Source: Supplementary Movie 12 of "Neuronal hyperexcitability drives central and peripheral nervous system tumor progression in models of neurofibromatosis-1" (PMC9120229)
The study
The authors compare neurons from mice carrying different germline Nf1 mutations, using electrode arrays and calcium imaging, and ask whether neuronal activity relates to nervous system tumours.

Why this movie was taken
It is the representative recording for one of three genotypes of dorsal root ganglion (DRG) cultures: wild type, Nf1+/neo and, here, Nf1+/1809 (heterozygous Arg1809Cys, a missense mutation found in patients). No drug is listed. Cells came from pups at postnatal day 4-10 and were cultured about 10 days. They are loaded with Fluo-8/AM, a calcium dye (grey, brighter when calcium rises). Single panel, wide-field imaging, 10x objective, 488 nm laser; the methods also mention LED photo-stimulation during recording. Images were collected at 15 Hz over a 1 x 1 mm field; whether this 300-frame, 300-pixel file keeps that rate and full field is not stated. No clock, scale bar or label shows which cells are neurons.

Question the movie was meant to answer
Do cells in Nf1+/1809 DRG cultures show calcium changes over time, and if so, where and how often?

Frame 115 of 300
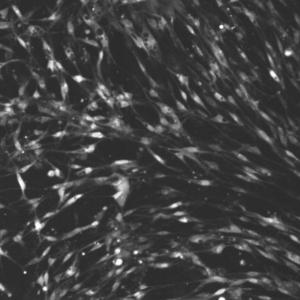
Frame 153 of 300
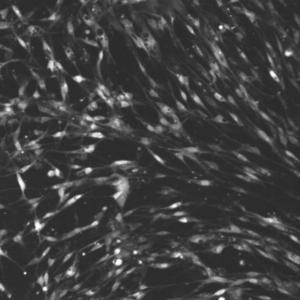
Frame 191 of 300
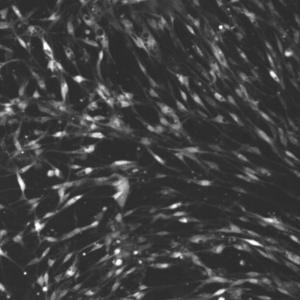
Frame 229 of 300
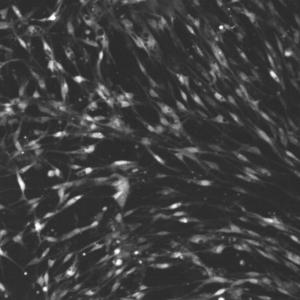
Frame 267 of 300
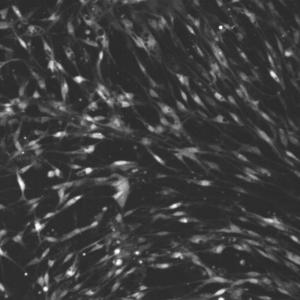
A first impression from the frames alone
Calcium fronts within single cells travel at an awkward intermediate speed, with a process often leading. Seen: in several elongated cells one process brightens several frames before the body, and in three of them the opposite process follows. From the notes, the front moves at about 170-300 µm/s if the file keeps 15 Hz and a 1 mm field. Established knowledge: store-release waves in many non-excitable cells travel at tens of µm/s, and spikes are far faster than this. The notes call store release the likelier carrier, but this speed is high for an ordinary store-release wave. Thin processes have a high surface-to-volume ratio and could rise first during one cell-wide calcium entry, but then both processes should lead, whereas the opposite process is last. Inference: possibilities are a hybrid of calcium entry and store release, several release sites firing in sequence, or a store wave plus a wrong frame rate or scale.

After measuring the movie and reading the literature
Calcium waves in cells run at ordinary speed
Calcium sweeps along single spindle-shaped cells in this nerve-ganglion culture, but the movie is very probably time-compressed about nine-fold, so the sweep runs at roughly 20-40 micrometres per second, the usual pace of a calcium-release wave, and not at an odd intermediate speed.

The large spindle cells in this Nf1+/1809 ganglion culture do not light up all at once. In 5 of 5 large events a front is measurable, with lags of 3-12 frames where a whole-cell simultaneous rise would give 0.1-0.3. In the lower-right cell it takes about 17 frames to pass from one process through the body to the other. The first reader's observation is therefore real, with corrections: the plain order process, body, opposite process holds in two of four sites. The central front starts inside a process and spreads both ways, and the upper-left case looks like two events in neighbouring bodies.

The puzzle was the speed, and it rests on frames being 1/15 s apart. The key test, a direct clock for Movie 12, failed: its published trace could not be placed in the file (r 0.61, null 0.67), and no metadata was available. The clock comes from sister movies. The five-peak trace of Fig. 5B fits one cell of Movie 11 (r 0.93, control 0.57), and the four-peak vehicle trace of Fig. 7G fits one cell of Movie 17 (r 0.94, control 0.61), each end to end on 300 frames. Captions say 3 minutes and the 30 s bars agree. A frame is then 0.6 s. These are 2 of 6 DRG movies; the other four gave no accepted match. That Movie 12 shares this clock is an inference from identical format and similar event widths.

On that clock eight fitted segments run at 20-42 um/s. Waves in active non-egg cells are compiled at 15-40 um/s (PMC4300085). The awkward intermediate speed goes, and with it the need for a hybrid mechanism; this meets the reader's own refutation criterion, subject to the inferred clock. Store release is the likeliest carrier, but untested.

Lags of 2 frames or more occur in 16 of 29 large events, in all five other DRG movies opened, including wild type, so they are not a feature of this mutation. The other 13 events show less, and one Movie 16 cell ranged from 1.1 to 9.9 frames, so a slow front is common but not universal.

The source paper plots the transients and counts them as action potentials; in what I read it reports no fronts or speeds. Whether any slow waves entered that count is open. The two matched cells show only short lags, and the reported TTX effect argues against it. The finding is ordinary biology made strange by a time-compressed file.

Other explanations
1. True 170-300 um/s front (hybrid entry plus store release): about 5%. Needs 15 Hz frames in Movie 12 alone, or wrong captions and bars in two figures. For it: Movie 12 itself could not be matched.
2. Simultaneous cell-wide entry seen earlier in thin processes: <3%. Against: the opposite process is last, 20% and 50% rises agree, and the simultaneous model gives 0.1-0.3 frame against 3.2-12.1 in 5/5 events.
3. Release sites firing in sequence: not separable from a wave at 3.3 um/px and 0.6 s; it would be a saltatory form of the same wave.
4. Action potential as the visible front: excluded at these speeds (established knowledge); crossings last about 3-10 s. A spike could still trigger a wave.
5. Signal passing between two cells: possible for the upper-left pair (n=1; about 13 frames apart); chance is not excluded.
6. Different field width: 10x with a common camera could be ~1.3 mm, raising speeds by a third to about 27-56 um/s (inference), still tens of um/s.

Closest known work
NEAREST: PMC4300085 (opened). Its introduction cites Jaffe's compilation of 42 systems, with waves of 15-40 um/s in fully active non-egg cells at room temperature, running pole to pole. Same speed and form; differs in being a model paper, not DRG cells. What is left as new: only the cell setting (spindle cells in mouse DRG culture) and the time-base correction.
PMC8706707 (opened): zebrafish radial glia events with maximal speed 40-60 um/s, 15-25 um/s after gap-junction block. Same order; mostly between cells.
PMC10564127 (opened, passages): spontaneous calcium transients in zebrafish DRG satellite glia. Related glia; no within-cell speed in the passages read.
PMC10060658 (opened, passages): evoked calcium transients in glia and sensory neuron cultures; no speed found.

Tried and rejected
Trace matching: six templates against six DRG movies; only two accepted. Fig. 5B WT in Movie 10 (r 0.55, null 0.68), Fig. 5B 1809 in Movie 12 (0.61, null 0.67), Fig. 5D Veh in Movie 13 (0.44, null 0.61), Fig. 7G Veh in Movie 16 (0.45, null 0.62) and Fig. 7G IN-1 in Movie 17 (0.48, null 0.54) all failed. Fig. 5D Veh gave r=0.78 (null 0.68) in Movie 16, with peak times off by up to 10 frames: not accepted, but it shows that a value just over the null can arise in an unrelated movie. A Movie 16 cell fits the Fig. 7G IN-1 trace only with a free offset and stretch: not used. Fig. 7G Veh matches the file titled 'after IN-1', so those labels may be exchanged; this does not affect the clock. In Movie 16 one cell gave lags of 9.9, 2.1, 1.7 and 1.1 frames in four events, so the front is not fixed even within a cell. No paper on wave speed in cultured Schwann cells was found.

